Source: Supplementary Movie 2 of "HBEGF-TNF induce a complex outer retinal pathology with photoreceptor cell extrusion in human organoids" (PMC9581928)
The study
The authors grow retinal organoids from human induced pluripotent stem cells of healthy donors, add the factors HBEGF and TNF ("HT") daily to organoids about 200 days old, and study what happens to photoreceptors and Müller glia.

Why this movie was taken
To follow cell nuclei live in a whole organoid in culture on day 6 of HT treatment. Spinning disk confocal, 20x objective, focused on a cross-section of the retina. Red is SiR-DNA, a live nuclear dye. Differential interference contrast (DIC) shows the position of the outer limiting membrane and photoreceptor inner segments. After a title card, a snapshot shows the region filmed; part 1 is DIC plus SiR-DNA, part 2 is SiR-DNA alone in slow motion. The methods give four frames per hour; a clock in minutes is printed. The white outline is drawn around a SiR-DNA-labelled object; the yellow line probably marks the apical organoid boundary, as in a related figure. The scale bar length is not stated in the material available. No untreated control is described for this movie.

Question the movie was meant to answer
How do cell nuclei near the apical border of the treated organoid behave over time?

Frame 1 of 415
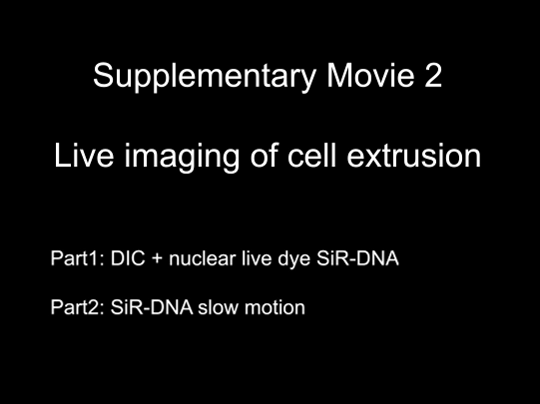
The system is a human retinal organoid, about 200 days old, whose outer layer is a polarized neuroepithelium. Photoreceptors stack their nuclei in an outer nuclear layer, and Müller glia span the tissue between them. In retina generally, the two cell types are joined near the apical surface by adherens junctions, which together form the outer limiting membrane. Photoreceptor inner segments project beyond this membrane while the nuclei normally stay beneath it, so a nucleus crossing it suggests that a cell body is leaving the epithelium.

HBEGF activates EGF-family receptors, and TNF drives inflammatory and sometimes death signalling. In other systems these pathways can push glia toward reactivity and remodel junctions and the cytoskeleton. On day 6 of treatment, the experiment asks whether nuclei near the apical border hold their place, shift within the layer or pass out of it. SiR-DNA reports DNA position and compaction, but it does not identify cell type or, alone, tell a living cell from a dying one.

No tissue is visible yet: this frame is a title card, so the organoid's state cannot be judged. Its words "cell extrusion" are the authors' interpretation, to be tested against nuclear movement relative to the outer limiting membrane.

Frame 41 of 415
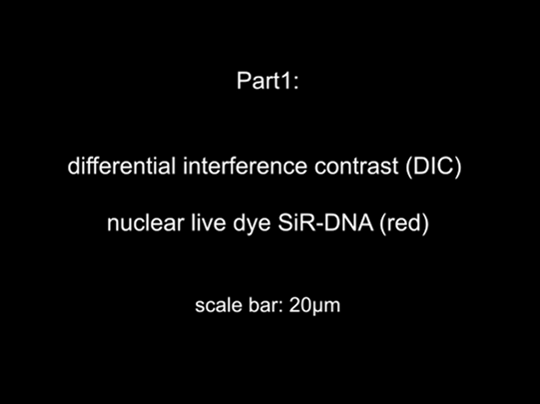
The organoid is still out of view, because this card only introduces part 1, so nothing can yet be said about how its nuclei behave. The card does give the 20 µm scale bar length that the background lacked. Photoreceptor nuclei in human retina are typically about 5 to 8 µm across, so the bar should span roughly three or four of them. Nuclear movement can therefore be judged in cell-body lengths: a shift of a micron or two could be jostling within the layer or tissue drift, whereas a cell leaving the epithelium should carry its nucleus at least one full nuclear diameter past the outer limiting membrane.

Pairing the two signals matters for the same reason. SiR-DNA marks where the DNA is, and DIC shows the membrane and inner segments that the nucleus must pass, so part 1 can test position relative to that border.

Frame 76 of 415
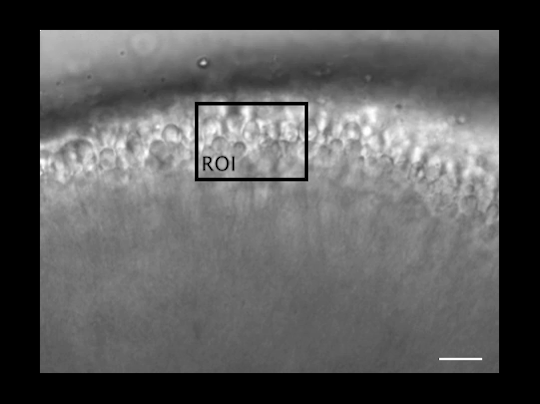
The treated organoid still has a polarized retinal architecture in this first view of it, a single DIC snapshot with no nuclear signal. Deeper tissue is dense and faintly striped at right angles to the surface, as expected of radially aligned photoreceptors and Müller glia. Along the apical side lies a band of rounded, refractile bodies facing the medium. The outer limiting membrane probably runs where this band meets the smoother tissue, although no sharp line marks it here.

If the bar is again 20 µm, many of these bodies are roughly 8 µm wide and the band is about 30 µm deep. That size fits swollen, cone-like inner segments, which project past the membrane in mature organoids, but also whole cell bodies already expelled during six days of HT. DIC cannot separate these; SiR-DNA can, because inner segments lack nuclei. The boxed region spans the band and the tissue just beneath, where a crossing nucleus should be caught.

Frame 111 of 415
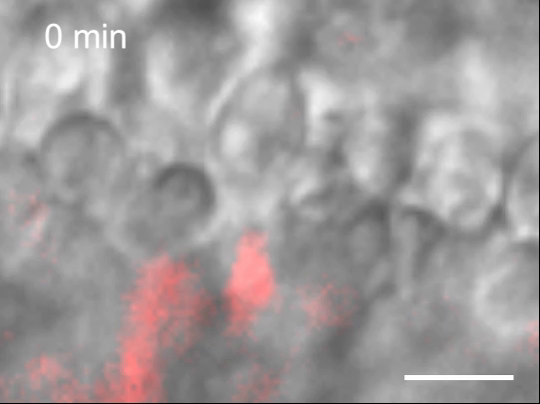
At time zero, the labelled nuclei still lie beneath the inner-segment band, so this is the baseline for any crossing. The brightest SiR-DNA nucleus is compact and tapers toward the apical surface, but its tip stops short of the large rounded body above it, leaving an unlabelled gap of a few micrometres around the level where the outer limiting membrane probably lies. Beside it, a longer, more diffuse signal runs deeper, perhaps from overlapping nuclei. The taper could mean a nucleus squeezing apically, but one time point shows no direction, and brightness could reflect condensed DNA, better dye uptake or focus.

The rounded bodies above show almost no SiR-DNA, which favours swollen inner segments over expelled cell bodies. This is not conclusive, because few nuclei below are strongly labelled either.

Matching this view to the boxed region makes its bar about half the snapshot's. If the snapshot bar is 20 µm, this one is about 10 µm, and the bright nucleus is a plausible 4–5 µm wide.

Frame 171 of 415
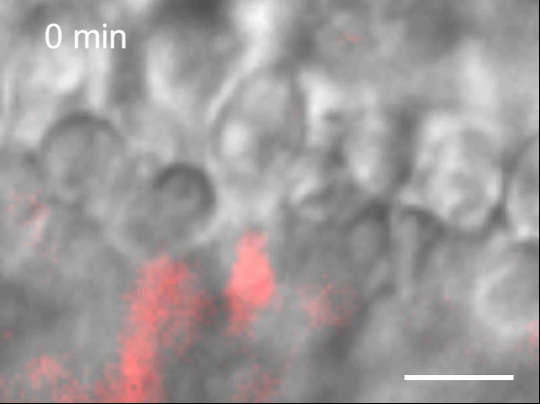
The organoid has not changed: the clock still reads 0 min and the nuclei have not moved, so this interval only fixes the starting anatomy. The authors' labels, shown briefly, identify the bright, tapered SiR-DNA object as a photoreceptor nucleus and the large, nucleus-free rounded body above it as an inner segment, supporting the earlier reading of that band.

Their organoid border runs along the base of that inner segment. The outlined nucleus starts roughly 2 µm below it, if the bar is 10 µm, and its brighter SiR-DNA signal about 3 µm below. Including its dim basal end, the outlined nucleus is about 11 µm long, so clearing this border would take about 13 µm of apical travel.

The photoreceptor identity fits the position, since Müller nuclei normally lie deeper, but no cell-type marker confirms it. Nor does alignment alone prove that this nucleus and inner segment belong to one cell.

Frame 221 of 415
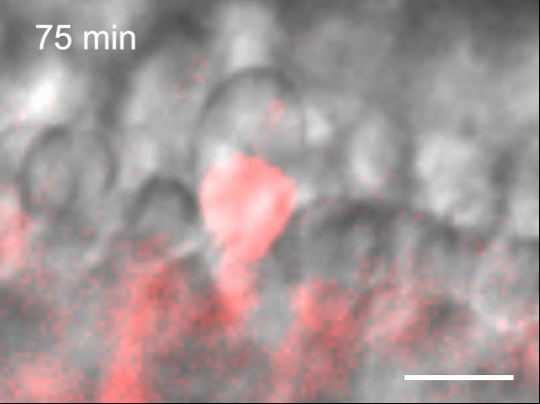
The photoreceptor nucleus is now moving apically through the border and into the base of the inner segment above it. Its tip advances about 7 µm in 75 min, taking the bar as 10 µm: slowly at first, about 5 µm between 30 and 60 min, then hardly at all. Adjacent rounded bodies do not move apically with it, so this is not drift. The inner segment's outer dome stays in place as the nucleus fills its base, which supports the two belonging to one cell.

The nucleus passes as a slim column, then balloons to almost 9 µm wide above a narrow neck. That suggests squeezing through a tight opening, probably the junctional ring of the outer limiting membrane, perhaps driven by actomyosin contraction or neighbour pressure. Some of the gain in size and brightness could be focus or dye uptake. The nucleus has not fragmented, but death is not excluded. Labelled DNA still lies beneath the neck. It became clearer by 75 min, after most of the chromatin had already moved up, so it may be another nucleus coming into view as readily as a trailing tail; either way, complete extrusion is not shown.

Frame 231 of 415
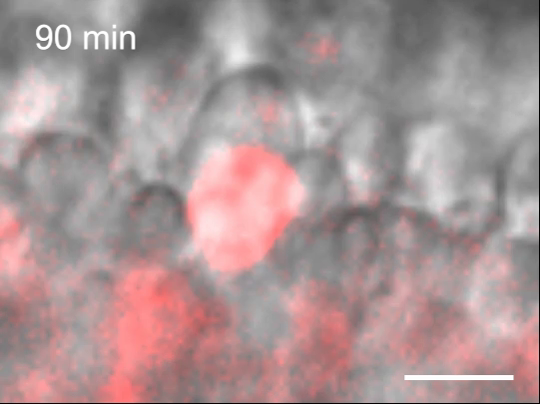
The photoreceptor nucleus has now taken on an oval outline, and the labelled stalk beneath it has gone. In 15 min the lower limit of the bright signal rises about 5 µm (bar taken as 10 µm) while the tip gains only about 1 µm, turning a teardrop into an oval. The rear of the nucleus may have pulled up through the constriction, by elastic recoil or a squeeze from junctional actomyosin. But the stalk had brightened late, and diffuse SiR-DNA persists below and to one side of the nucleus, merging with its neighbours. A second nucleus shifting or leaving focus would look the same, so withdrawal of a chromatin tail is possible rather than shown.

The oval, about 11 by 12 µm, is large for a photoreceptor nucleus. Swelling or chromatin decondensation could explain this, as could flattening or better focus. It is neither shrunken nor fragmented, which argues against classic apoptosis so far but not against necrotic swelling.

Its base sits near the former neck, and the inner-segment dome still caps it. Measured from the time-zero border, roughly half may remain below, so full extrusion is not established.

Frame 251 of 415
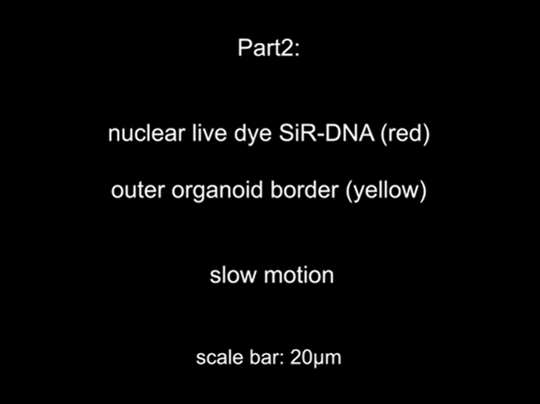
The photoreceptor's fate remains open: when last seen, at 90 min, its nucleus filled the base of the inner segment, but no cell had visibly detached. This card shows no tissue, so it adds no new behaviour. Because the inner-segment dome barely moved, what part 1 shows most directly is a nucleus shifting within what is probably its own cell. Displaced photoreceptor nuclei are also known from aging and diseased human retina, and such a shift could precede extrusion or stop short of it.

Part 2 will show SiR-DNA against a drawn outer border. It can test whether the tail was trailing chromatin and whether the nucleus's base clears the border, but without DIC it cannot show the cell body leaving. Slow motion adds no time points to the 15-min sampling.

The card again states a 20 µm bar. Applied to part 1's close-up, that would make the nucleus over 20 µm across, implausible for a photoreceptor, so 10 µm remains the better, though inferred, calibration there.

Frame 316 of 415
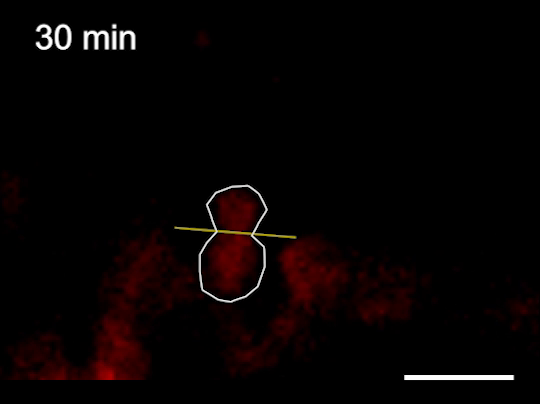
The photoreceptor nucleus creeps apically and begins to pinch at its middle, as expected if it is entering a tight opening such as the junctional ring of the outer limiting membrane. By 30 min its SiR-DNA has two continuous lobes, each about 3 µm wide, with a mild waist of about 2 µm; the drawn outline exaggerates the neck. The waist suggests a deformable nucleus being squeezed, though the force could come from actomyosin or from neighbours.

The crossing itself is less certain than it looks. With the bar taken as 10 µm, the tip advances only about 2 µm in 30 min and the base about 1 µm, while the authors' border is redrawn about 3.5 µm deeper between 15 and 30 min. The tissue did not retract by that much: DIC in part 1 at the same times shows the adjacent bodies shifting by less than 0.5 µm. The line now runs beneath the rounded body it first crossed. How much of the nucleus counts as outside therefore depends on which level is taken as the border.

The nucleus dims as a neighbour brightens, so focus is a likelier cause than decondensation.

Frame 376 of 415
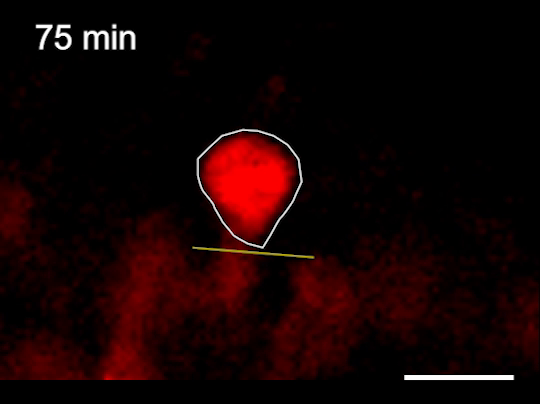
The photoreceptor nucleus passes most of its chromatin through the constriction between 30 and 60 min, then nearly stalls. At 45 min the apical lobe has grown while the basal lobe has shrunk and dimmed, as expected if one deformable nucleus is being squeezed through the junctional ring and re-expands beyond it. With the bar taken as 10 µm, its tip advances about 4.5 to 5 µm by 60 min, then under 1 µm by 75 min.

The outlined nucleus now lies wholly above the border, but that border has been redrawn nearly 2 µm deeper since 30 min. SiR-DNA also lies beneath its tapered base, outside the outline. This signal was faint at 45 min and grew about fivefold by 75 min, far more than in neighbouring nuclei and while the outlined chromatin was already above it. Another nucleus moving into view is therefore at least as likely as a tail left behind.

The nucleus becomes both larger and much brighter. Decondensation alone should dilute the signal, so movement into focus or increased dye uptake is likelier, the latter possibly through a failing membrane. Neighbours also brighten, but less, which fits some general dye uptake. It has not fragmented, but its viability remains unknown.

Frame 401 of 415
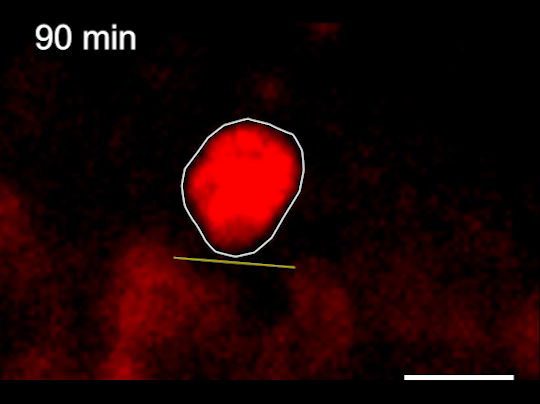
The photoreceptor nucleus rounds from a teardrop into an oval with almost no further travel. With the bar taken as 10 µm, the tip gains only about 1 µm and the nuclear centre hardly moves, while the pointed base becomes broad. This is the shape recovery expected of a deformable nucleus once its rear is free of a constriction, so re-expansion explains it better than continued migration.

The SiR-DNA strand beneath its base fades, leaving a dark gap directly below, but a diffuse signal persists to one side. The strand could be a chromatin tail drawn upward or a neighbouring nucleus that shifted or left focus; SiR-DNA in one plane cannot decide. The nuclear signal also nears the top of the display range, so some of the apparent growth may be brightness spreading the visible edge, with focus, dye uptake and swelling remaining possible.

The nucleus clears the drawn border, but that line is again about 1 µm deeper, roughly 6 µm in total since time zero. One neighbour's apical edge recedes about 2 µm over the movie while another's barely shifts, so tissue retraction does not account for most of that change. The movie therefore supports nuclear passage through a tight opening; without a visible cell body, complete extrusion, death and dependence on HT remain unproven.

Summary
In retina, photoreceptor nuclei normally stay beneath the outer limiting membrane, the belt of junctions joining photoreceptors to Müller glia, while inner segments project beyond it. In this HT-treated organoid, one nucleus, identified as a photoreceptor's by the authors' label and its position, left that arrangement within 90 min. At 0 min it lay just below the border, narrow and tapered. By 30 min it had advanced about 2 µm, if the bar is 10 µm, and showed a mild waist. Between 30 and 60 min most of its chromatin moved apically, the tip advancing about 5 µm. It then nearly stalled, ballooned above a narrow neck at 75 min. By 90 min it was oval, and the labelled strand beneath it had faded; whether that strand was its own tail or another nucleus is unresolved. A deformable nucleus squeezing through a tight opening, probably the junctional ring, explains this sequence best; the source of force is unknown. No other nucleus in the close-up was seen to cross, and the overlying inner-segment dome stayed in place.

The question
Partly answered. One nucleus near the apical border moves outward, narrows at the border, and passes into the base of the inner segment, while its neighbours stay behind. Frames 111, 221 and 231 show this with DIC; frames 316, 376 and 401 show the waist, the passage and the rounded nucleus above the drawn line. That line is redrawn about 6 µm deeper over the movie, while adjacent bodies recede by about 2 µm at most, so the moment and degree of clearance are uncertain. No cell body visibly detaches, so the movie shows nuclear displacement consistent with extrusion, not completed extrusion. This movie alone has one nucleus and no control. The paper's Supplementary Movie 3 shows a second nucleus, also on day 6 of HT, repeating the waist, passage and rounding. In Supplementary Movie 4, several large labelled bodies lie outside the membrane of an organoid treated for 9 days, and almost none in the control. These support repeatability and a link to HT, but do not give a frequency or show whether the cell is alive.

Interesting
First, the nucleus enters an inner segment whose dome hardly moves. Nuclear translocation within one cell may therefore precede, or occur without, cell loss. Ectopic nuclei within inner segments are also reported in an aged human eye with macular degeneration (PMC6445604). Moderately sure; sparse membrane labelling of photoreceptors, imaged in three dimensions for longer, would test it.

Second, passage is uneven: slow entry, a faster phase, a stall, then rounding with little tip advance. This could reflect a constriction that resists the widest part of the nucleus, followed by elastic re-expansion or basal squeezing. Dynein is another candidate motor, since it drives rapid apical movement of photoreceptor nuclei in developing mouse retina (PMC8356022). Moderately sure of the sequence, unsure of the force; a live junction reporter, with dynein, myosin or ROCK inhibition or laser cutting of the ring, would separate these.

Third, the nucleus becomes larger and brighter without fragmenting. The same happens to the nucleus in Supplementary Movie 3, so a chance focus shift is a less complete explanation. The dye was added just before imaging and neighbours brighten too, though less, so uptake probably contributes; in one human cell line, blocking efflux pumps evens out staining by this dye (PMC4600740), so a change in efflux could matter as well. The lack of fragmentation argues against classic apoptosis so far, but re-expansion, necrotic swelling, dye uptake and focus remain open. Low confidence; z-stacks with a genetically encoded histone label, a membrane-impermeant dye and a caspase reporter would discriminate.

